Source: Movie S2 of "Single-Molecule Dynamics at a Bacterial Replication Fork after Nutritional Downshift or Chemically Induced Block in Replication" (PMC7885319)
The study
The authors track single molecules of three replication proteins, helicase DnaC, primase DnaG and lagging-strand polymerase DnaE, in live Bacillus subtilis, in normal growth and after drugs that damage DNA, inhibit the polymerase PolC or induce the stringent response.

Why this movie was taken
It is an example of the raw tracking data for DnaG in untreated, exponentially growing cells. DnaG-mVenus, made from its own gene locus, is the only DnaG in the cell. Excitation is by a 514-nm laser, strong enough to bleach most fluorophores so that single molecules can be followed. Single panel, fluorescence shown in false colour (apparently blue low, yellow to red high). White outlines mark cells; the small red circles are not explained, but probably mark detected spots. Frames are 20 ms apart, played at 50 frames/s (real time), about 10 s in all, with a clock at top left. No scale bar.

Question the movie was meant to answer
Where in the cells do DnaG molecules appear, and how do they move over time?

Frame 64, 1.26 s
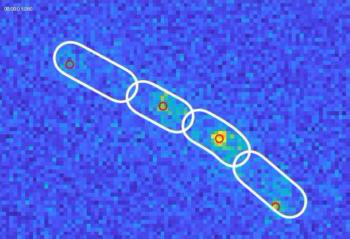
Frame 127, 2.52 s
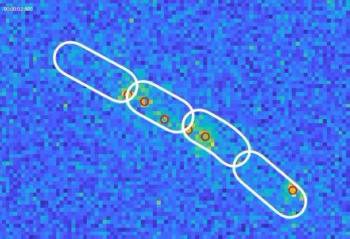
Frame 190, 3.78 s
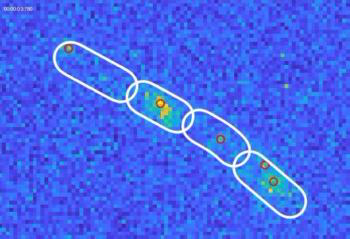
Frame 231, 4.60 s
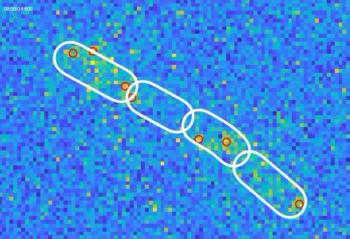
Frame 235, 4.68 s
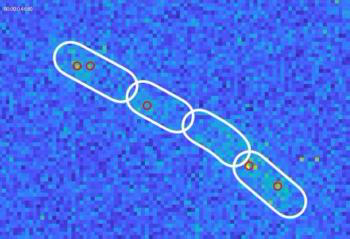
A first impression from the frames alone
DnaG keeps returning to one mid-cell site in the third cell over about 4 s. Seen: in the sheet frames at 1.26, 2.28, 3.42, 3.78, 4.26, 5.12 and 5.52 s, a DnaG marker lies within roughly one camera pixel of the same mid-cell place, read by eye. Between these times DnaG roams to both ends. The notes treat most of these spots as passing signal. Inference: the site outlives any one visit, as a helicase at a fork serving successive primase molecules would. The notes' hold at 1.74 to 1.90 s was near mid-cell, but whether it was at this exact place was not measured. Caution: the sheets are a sample, the cluster was picked after the fact, mid-cell is where diffusing molecules are often projected, and several of these markers are faint.

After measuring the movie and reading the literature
Mid-cell primase returns are not above chance
The DNA-priming protein DnaG does appear many times at one mid-cell place in one bacterium, but apart from one stop of about 0.2 seconds these appearances are not clearly more frequent than expected for molecules wandering through a small cell.

DnaG primase must visit a replication fork each time a new Okazaki fragment is primed. If a fork sat at one place in the third cell, separate DnaG molecules should stop there more often than elsewhere. The decisive test, a fork marker in a second channel, cannot be run on this movie, so the cause of any stop is untested.

The markers are real. All 7 of 7 lie within about half a camera pixel of one another per axis. Of 507 localisations in that cell, 45 lie within one camera pixel of the place, the densest in the cell.

The returns are another matter. I moved every track at random within the cell, keeping its shape. The peak is higher than expected (p = 0.007 for uniform placing, about 0.03 for smoothed placing), but four cells were available, and the smoothed figure then becomes about 0.1. The number of separate visiting tracks is ordinary: 27 against 26.6. One track, held in frames 87-95, supplies 10 of the 45 localisations. Dropping the largest contributor, in data and simulations alike, leaves p = 0.20 over the movie and 0.87 in the claimed window. Changing the ring threshold, radius or linking did not alter this (p 0.09-0.31). After 5.5 s the densest place is elsewhere. The sheets happened to show the place in 7 of 22 frames, against 30 of 214 in the window.

Several results lean the other way. Without the hold the peak stays in place, with 26 tracks against 9-20 at other axial positions. Five tracks stay there, or close by, for at least three frames, a borderline excess (p 0.04-0.07). A shallow fluorescence maximum remains. The test would usually miss 10 extra visits. A fork is therefore possible, just not shown.

Movie S1 shows what a lasting site looks like: DnaC foci about 6 and 40 times the cell level, against 1.4-1.9 in 4 of 4 DnaG cells.

The paper covers the substance. Fig. 3D sums this same chain, with bright spots near the middle of the third cell. The text calls DnaG accumulations barely detectable and proposes brief diffusion and capture; Figs. 4-6 and 8 and Fig. S4 give static fractions, confined events and dwell times, and Fig. 2 shows DnaG foci. What would be new, successive visits to one lasting place in one cell, is the part not supported. The claim concerns 1 cell of 4 in 1 movie.

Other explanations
1. A real mid-cell fork capturing DnaG repeatedly, about 35%. For: the 'against' items above; DnaG foci in untreated cells in the paper's epifluorescence; pooled confinement maps. Against: no excess of separate visits, no lasting focus in the median image, no repeat after frame 277. The test is weak: 10 added returning tracks are detected 22-30% of the time, 15 58-67%, 20 93-98%.

2. Pure diffusion, the hold included, about 4%. Against: 9 successive spots within 120 nm, if the camera pixel is 100 nm (not found in the passages read; the scale bar of Fig. 3 suggests a larger pixel, which would make the circle smaller in pixels). I did not simulate how often free molecules do this.

3. Artefact, about 1%. No identical successive frames; the spot is extended and moves off afterwards. Per-frame display scaling makes faint markers (frames 190, 214) weak evidence, and a ring may not be a single molecule.

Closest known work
Nearest: PMC7885319 (source, opened): sums this movie, shows weak DnaG accumulations, confined events and proposes diffusion and capture. Left as new: only the claim of successive visits to one place in one cell, which is not supported here.
PMC5403216 (passages opened): in E. coli, Pol III and clamp-loader subunits exchange within seconds while DnaB stays; different organism, no primase bound time in the passages read.
PMC5293282 (passages opened): DnaN foci lie near mid-cell or quarter positions in B. subtilis and E. coli; no DnaG.
PMC5419744, PMC8266626: search abstracts only, not opened.

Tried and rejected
My first wording, that one hold makes the site, was too strong: 35 of 45 rings are from other tracks and the maximum stays without the hold, so it is withdrawn. Removing track 34 after seeing it biased the test; repeated with the largest contributor dropped in every simulation too. Ring counting in the DnaC movie failed. Mean-intensity maps saturated; replaced by a check. First versus second half: maxima at (219,138) in frames 1-125, (225,141) in 126-250, (200,123) in 251-500. The smoothed null can absorb a broad mid-cell preference; the uniform null ignores crowding by the nucleoid; both are reported. Some rings on white outlines are missed; linking is mine, not u-track's.

